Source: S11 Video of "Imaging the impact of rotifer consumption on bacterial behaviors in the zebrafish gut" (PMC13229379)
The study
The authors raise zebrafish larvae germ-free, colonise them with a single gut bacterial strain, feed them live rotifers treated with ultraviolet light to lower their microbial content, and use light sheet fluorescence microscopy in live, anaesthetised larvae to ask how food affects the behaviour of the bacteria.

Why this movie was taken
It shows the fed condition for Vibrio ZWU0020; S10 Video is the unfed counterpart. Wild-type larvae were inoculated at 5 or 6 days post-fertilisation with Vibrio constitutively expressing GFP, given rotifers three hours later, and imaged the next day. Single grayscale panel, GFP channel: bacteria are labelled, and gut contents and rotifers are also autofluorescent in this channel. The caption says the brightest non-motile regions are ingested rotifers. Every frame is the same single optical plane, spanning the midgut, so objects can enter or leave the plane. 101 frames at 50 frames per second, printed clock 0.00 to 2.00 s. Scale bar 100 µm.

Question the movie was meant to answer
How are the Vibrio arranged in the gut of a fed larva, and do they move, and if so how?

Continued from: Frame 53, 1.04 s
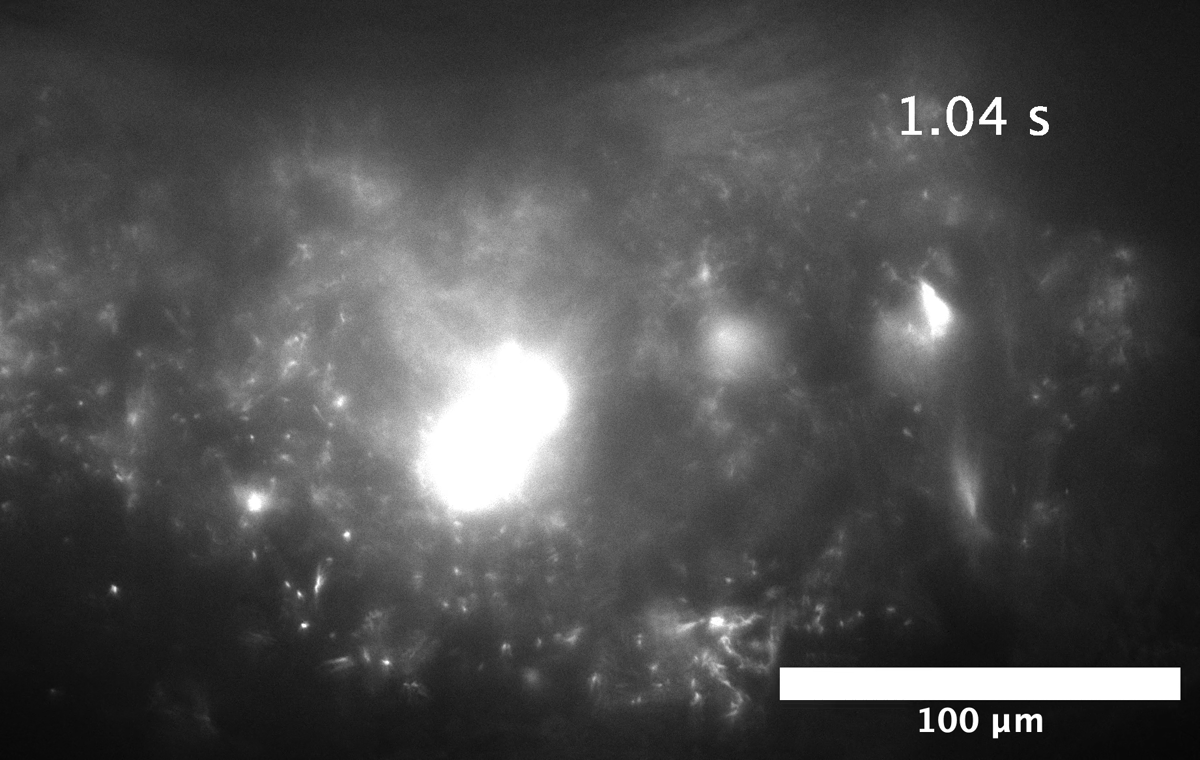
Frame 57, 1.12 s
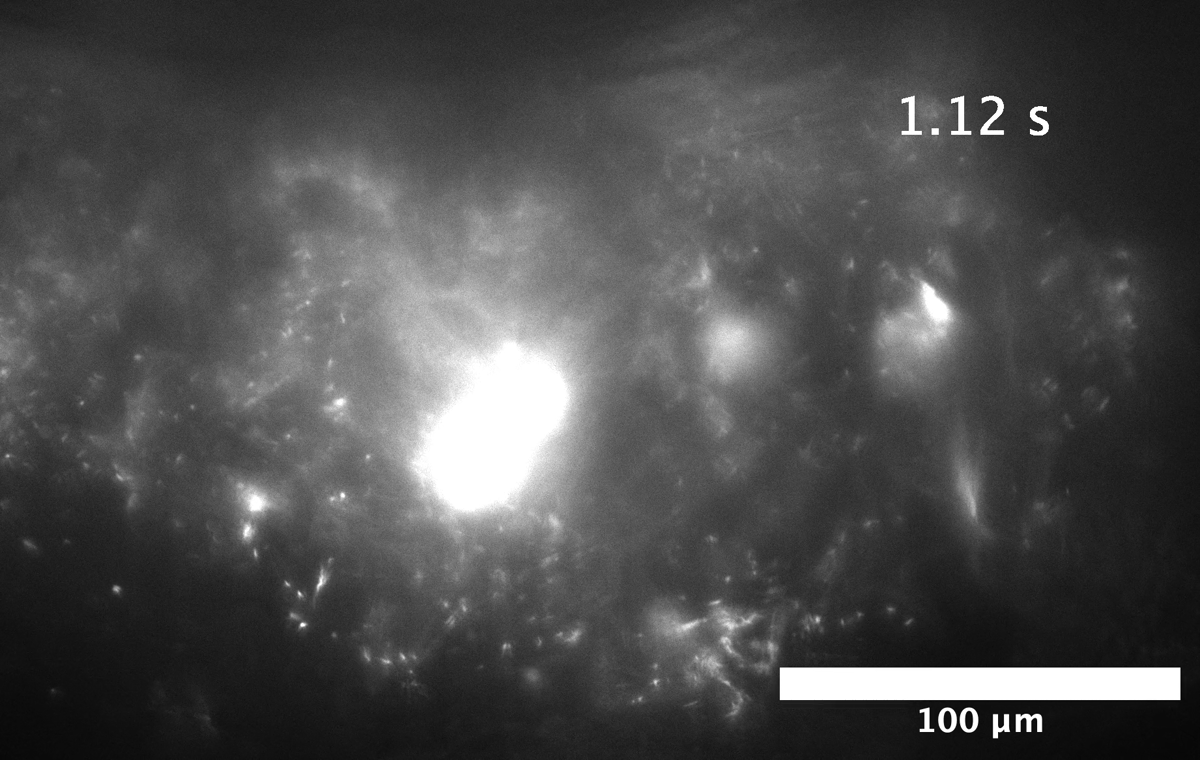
Cells crossing beside the small inclusion are now the better explanation for its brief widening. The bright area slims again over 1.06 to 1.08 s while its tip and the tapered streak hold, although a transient tilt of the food is not excluded. At 1.10 s short specks flare on the far edge of the hazy patch and mostly fade 20 ms later, another passing visit rather than settlement.

One Vibrio can probably be followed in the lumen next to the inclusion: a small speck advances in nearly the same direction from 1.08 to 1.12 s, about 4 µm in all, or roughly 100 µm/s. A speck some 15 µm away shifts by only about 1 µm. This contrast favours self-propulsion over a shared current, unless the slower cell is held.

Near the lower margin, two bright specks appear beside a persistent bright spot at 1.12 s, while the isolated speck, the anchored streak and the tangle's main strands remain.

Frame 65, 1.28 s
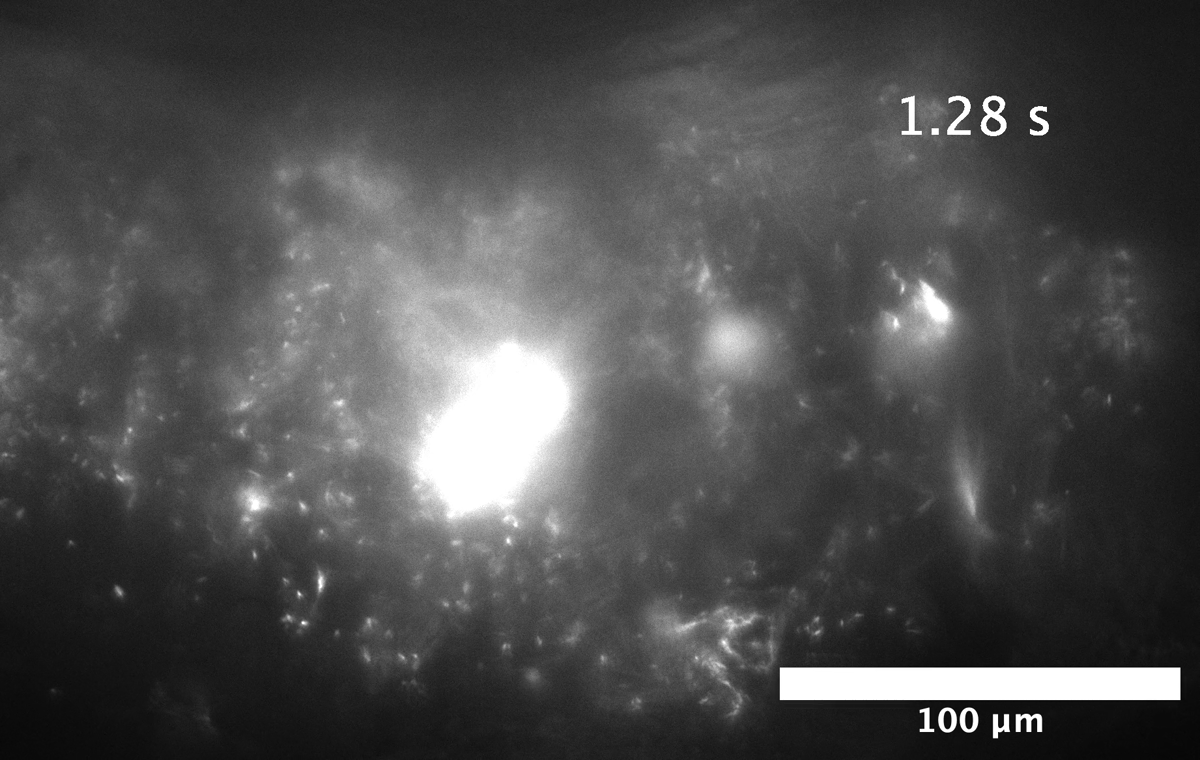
Vibrio gather again beside the small inclusion, and this visit lasts longer than a single crossing. A speck shows on the hazy patch at 1.18 s, brightens into a small clump at 1.20 s, becomes an upright streak at 1.22 s, and has opened into separate specks by 1.26 to 1.28 s, while the inclusion holds still. Several cells probably converged and parted, or cells turned through the plane near the food. They remain in view at 1.28 s, so this could be slowed swimming or brief contact, but 0.1 s does not establish attachment.

The tapered streak widens and dims by 1.18 s, then narrows again by 1.28 s near the same anchorage. A flexible strand rocking through the plane would do this, perhaps pushed by swimmers or local flow; no gut shift accompanies it.

Near the lower margin, two or three specks linger within about 5 µm of the persistent bright spot and rearrange around it through 1.28 s, like cells caught or circling there. The spot and the tangle stay put, and the isolated speck creeps by less than 1 µm.

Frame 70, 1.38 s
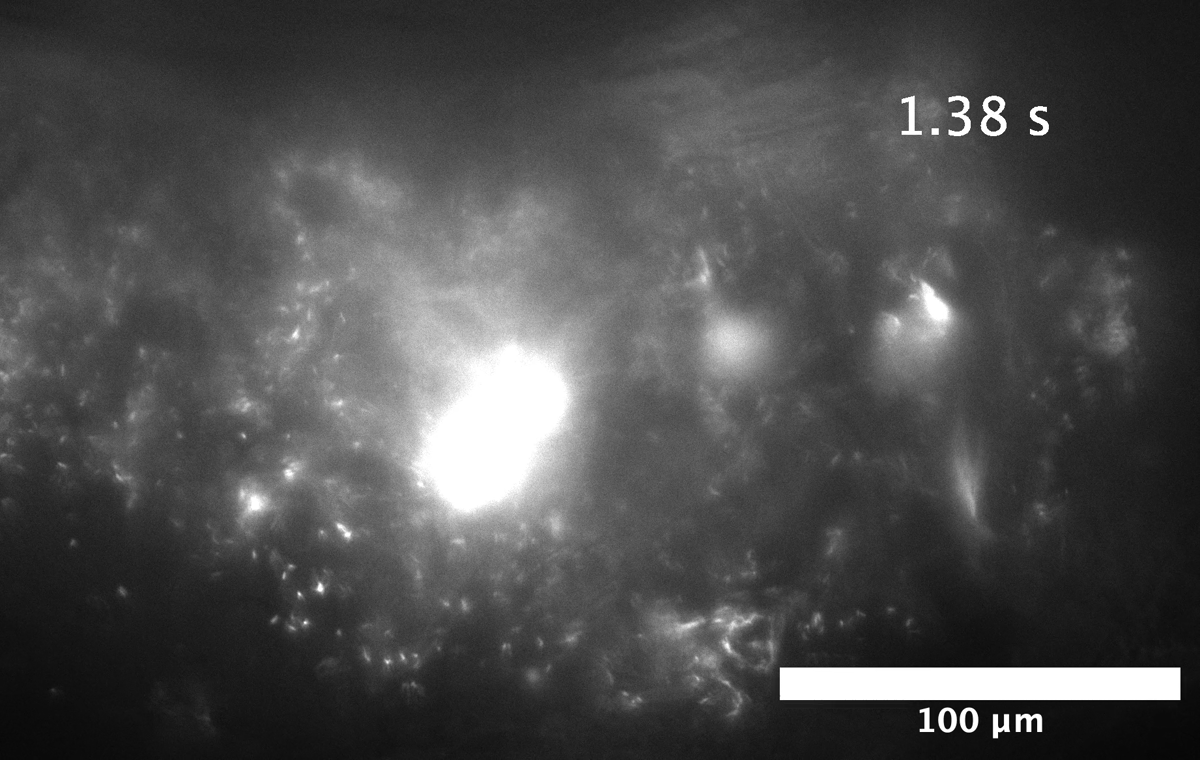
Vibrio keep regrouping around a stationary meal, with no visible gut contraction. On the rotifer's flank toward the dense field, haze from 1.34 s sharpens into a small knot of specks by 1.38 s, beside the bright clump that has kept its place. Nearby, a speck holds its position from 1.34 s, then looks like a short elongated body or pair at 1.38 s. Cells are probably converging or turning within the plane, while specks close to the rotifer's lower edge have largely gone by 1.36 s. Loss and gain in neighbouring patches fit independent swimming better than one shared current, though small eddies remain possible.

At the small inclusion, most visiting specks thin out, but one at the patch's edge stays within about 1 µm from 1.28 to 1.38 s, so at least one cell probably touches or catches on the food for longer than a passing visit. Near the lower margin, the streak shortens to a compact point without leaving its place, consistent with an anchored object tilting or folding. Farther along the gut, the loose group fills with haze again.

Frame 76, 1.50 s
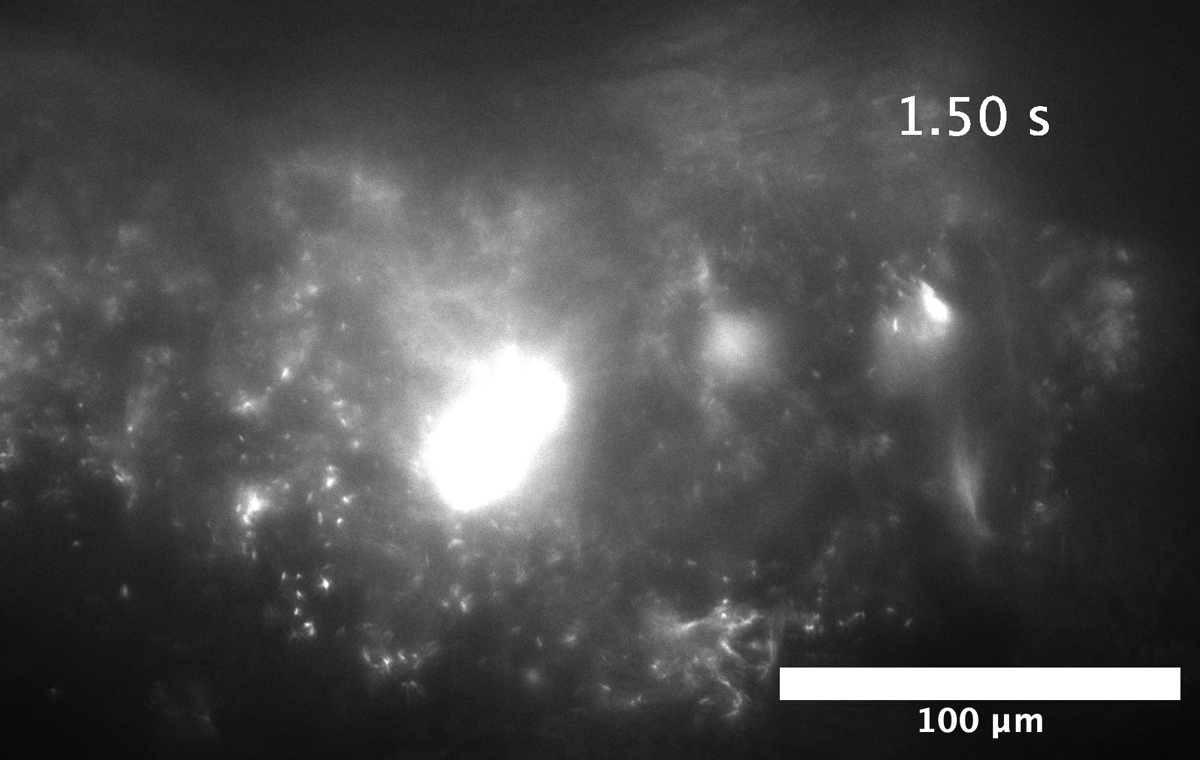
Held and swimming Vibrio mix on the rotifer's flank toward the dense field. The pair noted at 1.38 s leaves one compact speck that stays within about 1 to 2 µm through 1.44 s, while an elongated body beside it at 1.40 s is gone from there 20 ms later. The first is probably a cell caught on mucus or food, the second a swimmer crossing the plane. The knot beside the bright clump was a passing gathering: it loosens by 1.44 s, and by 1.50 s several specks lie nearer the rotifer, though I cannot tell whether they are the same cells.

Near the lower margin, the compact base of the anchored streak shifts by only about 1 µm while specks within about 10 µm below it rearrange from a spread pair into an upright row, so swimming or pivoting is likelier than a shared current.

The speck at the inclusion's patch edge stays within about 1 µm in every frame from 1.38 to 1.50 s, so one cell in prolonged contact is likelier than repeated crossings. The meal stays still.

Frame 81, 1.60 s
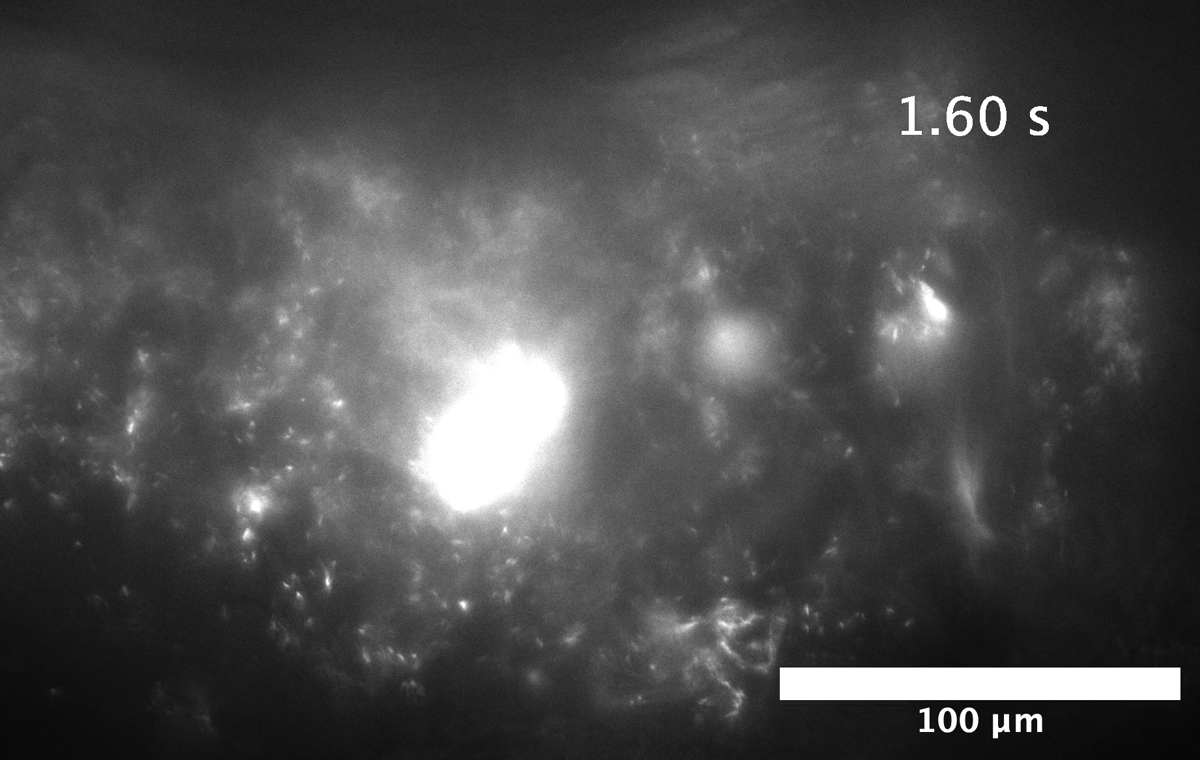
Passing and lingering Vibrio again separate on the rotifer's flank toward the dense field. The specks seen nearer the rotifer at 1.50 s have mostly left the plane by 1.54 s, so they were another short visit. Next to the fixed clump, loose specks give way to a zigzag at 1.52 s, then to one compact bright body at 1.54 to 1.56 s that dims at 1.58 s. Cells probably bunch and part there, or a chain turns through the plane.

Near the lower margin, the upright row breaks into a loose arc by 1.58 s, while the anchored streak's base beside it stays within about 1 µm and the streak elongates again by 1.60 s. An attached, pivoting object therefore persists next to moving cells.

The speck at the inclusion's patch edge is still present and has shifted only about 1.5 µm since 1.50 s. It has now been near the same place for about 0.35 s, much longer than the 20 to 60 ms crossings around it, so at least one cell probably lingers on the food. Unseen replacement by another cell remains possible. The meal and the tangle's main strands remain still.

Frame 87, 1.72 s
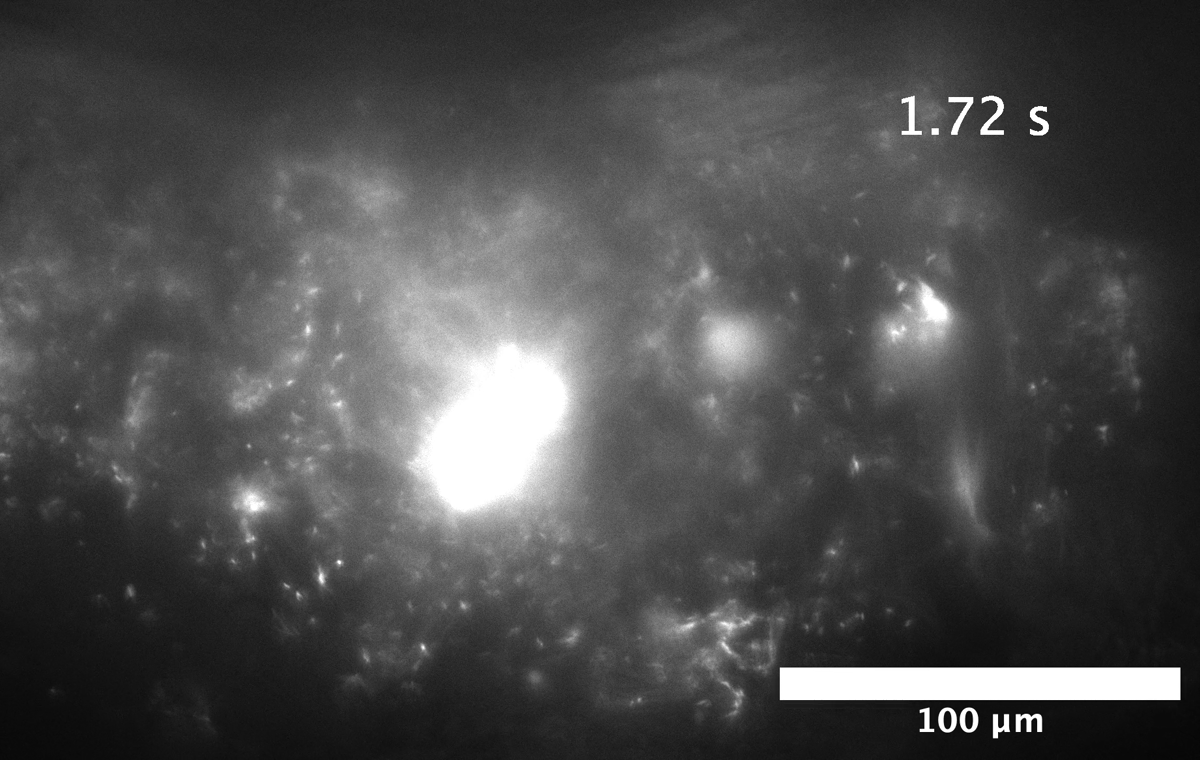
Vibrio gather again beside the small inclusion, some of them probably slowing or catching there. The speck that had lingered at the patch's edge slips about 2 µm along it by 1.66 s and can no longer be told from its neighbours at 1.68 s, so its contact was long but not firm. An elongated cell or pair appears at the inclusion's upper edge at 1.68 s and stays within about 1 to 2 µm through 1.72 s, changing its tilt slightly. Swimming at roughly 100 µm/s would have carried it about 4 µm, so it may be briefly held or turning on the spot. Meanwhile a row of specks along the patch's rotifer-facing side at 1.68 s regroups nearer the inclusion by 1.70 to 1.72 s. The food itself does not shift, so cells are moving against it, although a small eddy remains possible.

Elsewhere turnover continues in both directions: by 1.72 s, small specks have come into view in the open lumen between the inclusion and the rotifer, while the loose arc near the lower margin has largely faded from the plane. The tapered streak and the tangle's main strands keep their places, so there is still no sign of a gut contraction.

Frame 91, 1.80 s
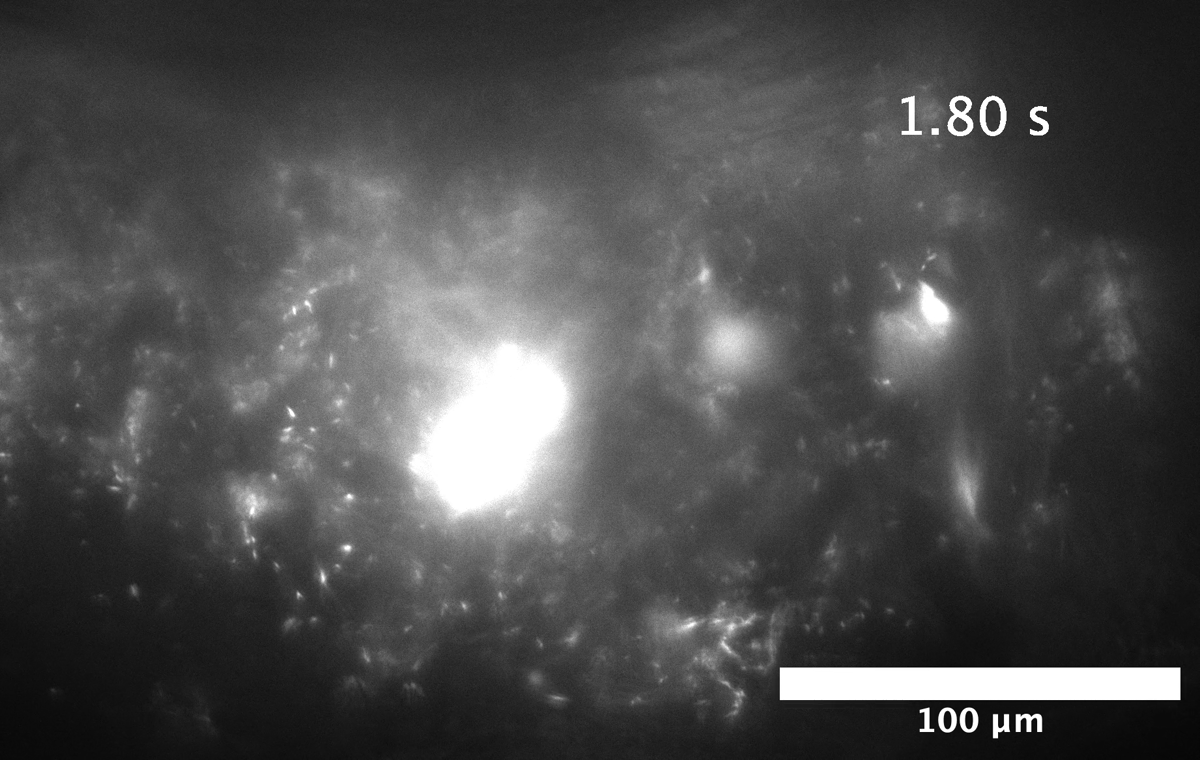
Vibrio leave one side of the food and appear on another while it stays still. The specks on the rotifer-facing side of the inclusion's patch are bright at 1.74 s; one is left at 1.76 s and none at 1.78 s, when a bright spot sits instead on the strand at the inclusion's upper edge. By 1.80 s a small pair lies at the patch's lower edge. Most of that gathering was therefore another passing visit, although a cell on the strand may be held.

In the open lumen below the patch, several specks form a rosette about 5 µm across. It emerges from haze at 1.74 s, stays in place through 1.78 s and flattens into a fainter row by 1.80 s. A neighbouring cell shifts about 2 µm by 1.74 s, then barely moves for 40 ms. These may be cells briefly grouped, perhaps on a food or mucus particle, or a small clump rotating through the plane; 60 ms cannot show stable aggregation.

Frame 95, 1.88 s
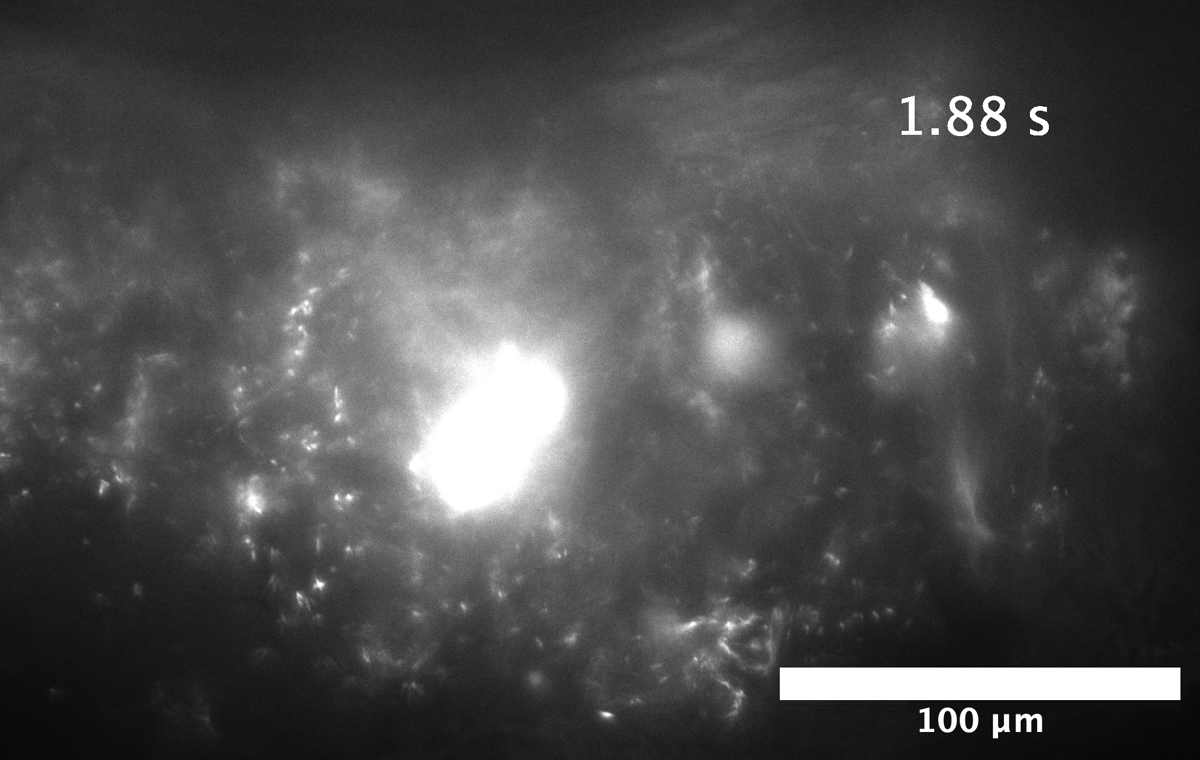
Vibrio briefly assembled in the open lumen have come apart, while others reach the food. The rosette, already a faint row at 1.80 s, is still traceable at 1.82 s but has left the plane by 1.84 s. That favours a passing group of cells over lasting aggregation, though a clump drifting out of focus would look similar. The pair at the lower edge of the inclusion's patch fades over the same 40 ms, and several specks then appear on the patch's rotifer-facing side at 1.88 s, with the inclusion unmoved. Cells on its upper edge also dim, weakening my suggestion that one was held there.

Near the lower margin, an elongated cell or pair swims about 13 µm toward the tangle between 1.80 and 1.88 s, roughly 160 µm/s, as the tangle's strands and nearby specks stay fixed. The anchored streak near the lower margin, below the rotifer's speck-rich flank, now looks like a bright star-shaped body on the same base, so it has probably turned or splayed rather than left.

